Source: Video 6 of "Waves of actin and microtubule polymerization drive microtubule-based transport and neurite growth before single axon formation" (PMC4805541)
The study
The authors film cultured hippocampal neurons from E18 rat embryos, before one neurite has become the axon. They study actin waves, growth-cone-like actin structures already known to travel along neurites, and ask how these relate to microtubules and microtubule-based transport.

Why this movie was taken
It is a fast recording of vesicle movement in a living neurite that has an actin wave. No drug treatment is mentioned. The neuron expresses F-tractin-mCherry (marks F-actin) and Citrine-Synaptophysin (marks vesicles carrying this presynaptic vesicle protein). There is one panel, shown in grey with signal dark on a light background. The two markers are shown one after the other, not side by side: a single F-tractin image comes first, to locate the actin wave, then the Citrine-Synaptophysin time-lapse. The change of appearance after the opening image is therefore a change of channel. Images were taken every 600 ms; the printed clock runs from 0 to 12 s. Playback is 5 frames per second, and some frames in the file are repeats. Scale bar 10 µm.

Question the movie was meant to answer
Where are the Synaptophysin-positive vesicles relative to the actin wave, and how do they move, if at all, over a few seconds?

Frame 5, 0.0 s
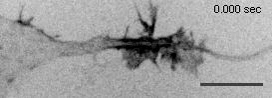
This young hippocampal neuron has built a patch of dense F-actin partway along a neurite, the structure called an actin wave. The broad, weakly labelled region at one end is probably the cell body, tapering into the neurite, and beyond the wave the shaft continues as a thin process with little F-actin. F-tractin marks the wave over roughly 15 µm, where veil-like lamellipodia spread mainly from one flank and filopodia-like spikes project mostly from the other. That mix resembles a growth cone, suggesting that both branched networks and bundled filaments are present, although a single image cannot show their assembly or the wave's travel. In other recordings, such waves move outward along neurites toward the tip.

Within the wave, two dense actin bands flank a paler central strip, probably the shaft core where microtubules run. These are the tracks on which kinesin and dynein motors carry vesicles; synaptophysin precursors are typically moved outward by kinesin-3. Neither microtubules nor motors are labelled here.

The wave is therefore a landmark. The Synaptophysin recording that follows will test whether vesicles gather in this actin-rich stretch, and whether they pause, pass through or reverse there. Their positions are not yet visible.

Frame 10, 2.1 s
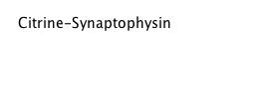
The neuron is not shown here: a title card marks the switch from F-tractin to Citrine-Synaptophysin, so the disappearance of the actin wave is not disassembly, and this interval tells us nothing about its behaviour. No experimental time can be read from the card either; the clock printed on the recording will be the reference.

What changes is the question being asked of the neurite. Synaptophysin spans the vesicle membrane, so its Citrine tag should report the carriers themselves, along with some signal from the Golgi, endosomes and plasma membrane. In other neurons, motor-driven carriers move at roughly 0.5 to a few µm per second, so a running vesicle could cover about 0.3 to 2 µm between 600 ms images, and could cross the 15 µm wave within the 12 s recording. Vesicles that are held or only diffusing would stay nearly in place.

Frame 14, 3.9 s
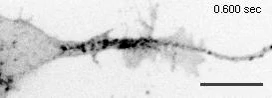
Synaptophysin carriers are crowded into the proximal neurite and the near part of the actin wave, in a stretch of about 15 µm. They are densest where the first veil leaves the shaft, so packed that single vesicles cannot be counted. Toward the wave's far end they thin out to a narrow line, and the process beyond holds only scattered puncta.

The veils and spikes carry just a faint, even signal, probably tagged protein in the plasma membrane. The carriers therefore keep to the shaft, as expected if they ride microtubules and the thin actin-rich sheets exclude most of them. A wider shaft could hold more vesicles, but the thicker cell body is mostly pale, so volume alone is an unlikely explanation. The dense cluster in the cell body may be Golgi.

A single time point cannot separate delivery from retention: this crowd could be stalled, or a stream in transit.

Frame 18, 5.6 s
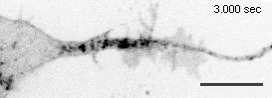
Most of the Synaptophysin carriers in this crowd are staying put rather than streaming through. Over 2.4 s, the densest clump, beside the first veil, and the smaller clumps toward the cell body hold their positions, whereas a carrier running at the speeds mentioned earlier would have covered more than 1 µm. That favours retention, although a clump this dense could exchange vesicles without moving.

A smaller population is probably mobile. On the outward side of the main clump, the fine mesh of puncta keeps rearranging and resolves into separate clusters with paler gaps, and a strong punctum at the neurite's base weakens. No single vesicle can be followed well enough to give its direction; slight bleaching or focus drift could explain some fading, but less readily the new gaps.

The held vesicles may be tethered, caught in actin, or pulled by opposing motors; nothing here distinguishes these. In the thin process beyond, the clearest puncta also stay in place, so pausing is not unique to the wave.

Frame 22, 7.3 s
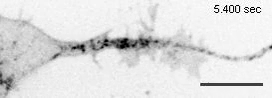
A carrier, or small group of carriers, now leaves the neurite's base and heads back toward the cell body, the first clear run in this recording. Between 3.6 and 4.2 s the base cluster gathers on one side of the shaft; by 5.4 s part of it has slid about 1.5 µm along the cell edge as an elongated streak, averaging roughly 1.4 µm/s, while a dimmer remnant stays at the base. Directed movement at that speed fits motor transport better than diffusion. Dynein on plus-end-out microtubules is the likely driver, but neurites at this stage often contain microtubules of both orientations (PMC12718633), so a kinesin is not excluded. A faint punctum already sat on this edge before the run, and the streak has now reached it.

The next clump outward stays in place while its compact mass opens into a short chain of puncta, and a neighbouring punctum drifts toward it. That drift is outward, about 0.7 µm over 2.4 s, several times slower than the run. Carriers beside it regroup over similarly short distances.

The crowd within the wave still holds its position, so retention dominates there. This exit happens nearer the cell body, and does not show carriers crossing or leaving the wave.

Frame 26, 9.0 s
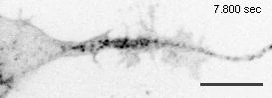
The returning carriers are lost at the cell-body edge, while the rest of the crowd stays held. The streak is gone by 6.0 s. The weak punctum left there sits exactly where one was already visible before the run, so it is more likely a resident vesicle than the returning group; it too has nearly faded by 6.6 s. The carriers probably moved on into the thicker cell body and left the focal plane, so neither their destination nor a continued run can be confirmed.

In the clump just outside the neurite's base, retention can now be seen at the level of small groups. Two neighbouring puncta keep their places within a few tenths of a micrometre for the full 2.4 s, while the material linking them to a third spot thins by 6.6 s and returns by 7.8 s. That suggests a few vesicles jostling among anchored ones, although brief defocus would look similar.

At the base itself, a dim remnant that did not join the run persists through 6.0 and 6.6 s and becomes slightly more distinct by 7.2–7.8 s, so departure emptied this site only in part. Within the wave, the dense crowd persists, with no resolvable vesicle crossing it or leaving outward.

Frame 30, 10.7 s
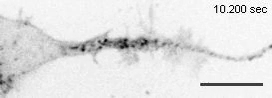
The main crowd of Synaptophysin carriers remains held in the wave's near part and adjoining shaft, now for almost the whole recording. At 10.2 s its two densest clumps sit where they were at 7.8 s, while carriers running at 0.5 µm/s or more would have covered at least 1 µm. This strengthens the case for a retained pool, although exchange inside the clumps would remain hidden.

Small rearrangements continue around that pool. Toward the wave's outer half, puncta become slightly more distinct along the shaft, but no vesicle can be tracked outward. The remnant at the neurite's base is clearest at 9.0 s, then dims and spreads across the shaft by 10.2 s without a visible run. In the thin process beyond, the brightest puncta also hold their places.

The wave's own membrane is less steady than its cargo. The broad veil at the far end, on the flank with the larger veils, loses roughly 40% of its visible area between 7.8 and 10.2 s, more than bleaching accounts for, while the smaller veil opposite keeps its size. This veil is probably thinning or withdrawing, although F-actin is not being imaged. The carriers in the shaft do not move with it. In other recordings, actin waves travel at only a few µm per minute, so these seconds are too short to show whether the pool moves with the wave.

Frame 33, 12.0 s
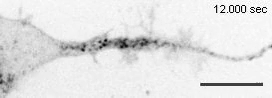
The retained pool survives to the end of the recording: Synaptophysin carriers still crowd the near part of the actin wave and the adjoining shaft, and the clump just outside the neurite's base has not moved since 10.2 s. At the wave's edge toward the cell body, about 3 µm short of the first veil, a partly merged group resolves into four compact puncta by 12.0 s. Each stays within about 0.2 µm of its earlier place, so vesicles probably regroup locally around anchored neighbours, although loss of surrounding signal by bleaching could also sharpen them.

Nearer the cell body, a streak a little over 1 µm long at 10.2 s breaks into weaker puncta by 10.8 s. These then lie in a loose row whose inner end reaches almost to the neurite's base by 12.0 s, partly closing the gap left after the earlier run. It may be a tubular carrier or several vesicles on one microtubule that spread apart; no punctum makes a traceable run. The far veil shrinks a little further.

Over 12 s, then, the carriers in the wave region mostly jostle in place, with one clear run, toward the cell body and outside the wave. What holds them, and whether a neurite without a wave would differ, this movie cannot say.

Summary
This young hippocampal neuron built a growth-cone-like actin wave, about 15 µm long, partway along a neurite; F-tractin shows its veils and spikes at 0 s. Microtubules and motors, which are unlabelled here, presumably carry Synaptophysin vesicles along the shaft inside it. From 0.6 s on the printed clock, these carriers crowd a stretch of shaft running from the neurite's base into the near half of the wave, densest beside the first veil. The veils hold only faint, diffuse signal, probably membrane protein.

The crowd largely stays put through 12 s, while puncta within it merge, separate and regroup over fractions of a micrometre. One carrier group breaks away: it gathers at the neurite's base at 3.6–4.2 s, slides about 1.5 µm toward the cell body by 5.4 s, and is lost from view by 6.0 s. That speed, about 1.4 µm/s, suggests a motor, perhaps dynein, though early neurites often contain microtubules of both orientations (PMC12718633). A dim remnant stays at the base, clearest near 9 s. Puncta in the thin outer process mostly hold their places. From about 7.8 s the far veil shrinks while the carriers stay where they are.

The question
Synaptophysin vesicles are enriched in the shaft within the near half of the actin wave, but the crowd also reaches back to the neurite's base, and vesicles are sparse toward the wave's far end. Most jostle locally without net travel; the only clear run is toward the cell body, outside the wave. The movie answers this partly. Comparing 0.0 with 0.6 s shows position, 0.6 to 12.0 s shows retention, and 4.2–5.4 s shows the run. Crowding hides single vesicles and possible exchange, and with F-actin imaged once and no wave-free neurite, it cannot show that the wave causes the accumulation or carries it along.

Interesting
1. The vesicle crowd is offset toward the cell body rather than centred on the wave. The wave's near part might slow outward carriers, or vesicles might lag behind an advancing wave. In another recording from this study, with both markers imaged for 41 min, Synaptophysin signal rises and travels outward with waves and tends toward their cell-body side, which favours a pool that follows the wave; the neurite also widens there, so volume contributes. The offset is clear in this cell; the cause is a guess. Simultaneous fast imaging of both markers, with photobleaching of the crowd, would separate following from slow exchange.

2. Held carriers sit beside jostling neighbours, and some puncta in the thin process are also held. Actin patches in mature dendrites stall lysosomes as a barrier and through myosin Va (PMC6669925), and synaptic vesicle precursors in worm axons pause at microtubule ends (PMC7873188); either could act here. I am fairly sure of the retention, not of its mechanism. Sparse photoactivation with single-vesicle tracking, combined with acute actin or motor inhibition, would help separate these.

3. The far veil on one flank loses roughly half its visible area between about 7 and 12 s, beyond what bleaching explains, while the smaller veil opposite keeps its size and the vesicle puncta stay sharp. Local thinning or retraction is therefore more likely than focus drift; confidence is moderate, because the signal is faint. The vesicle crowd does not respond within these seconds, so it is not simply coupled to this veil. Fast F-tractin imaging with a separate membrane marker would settle it.

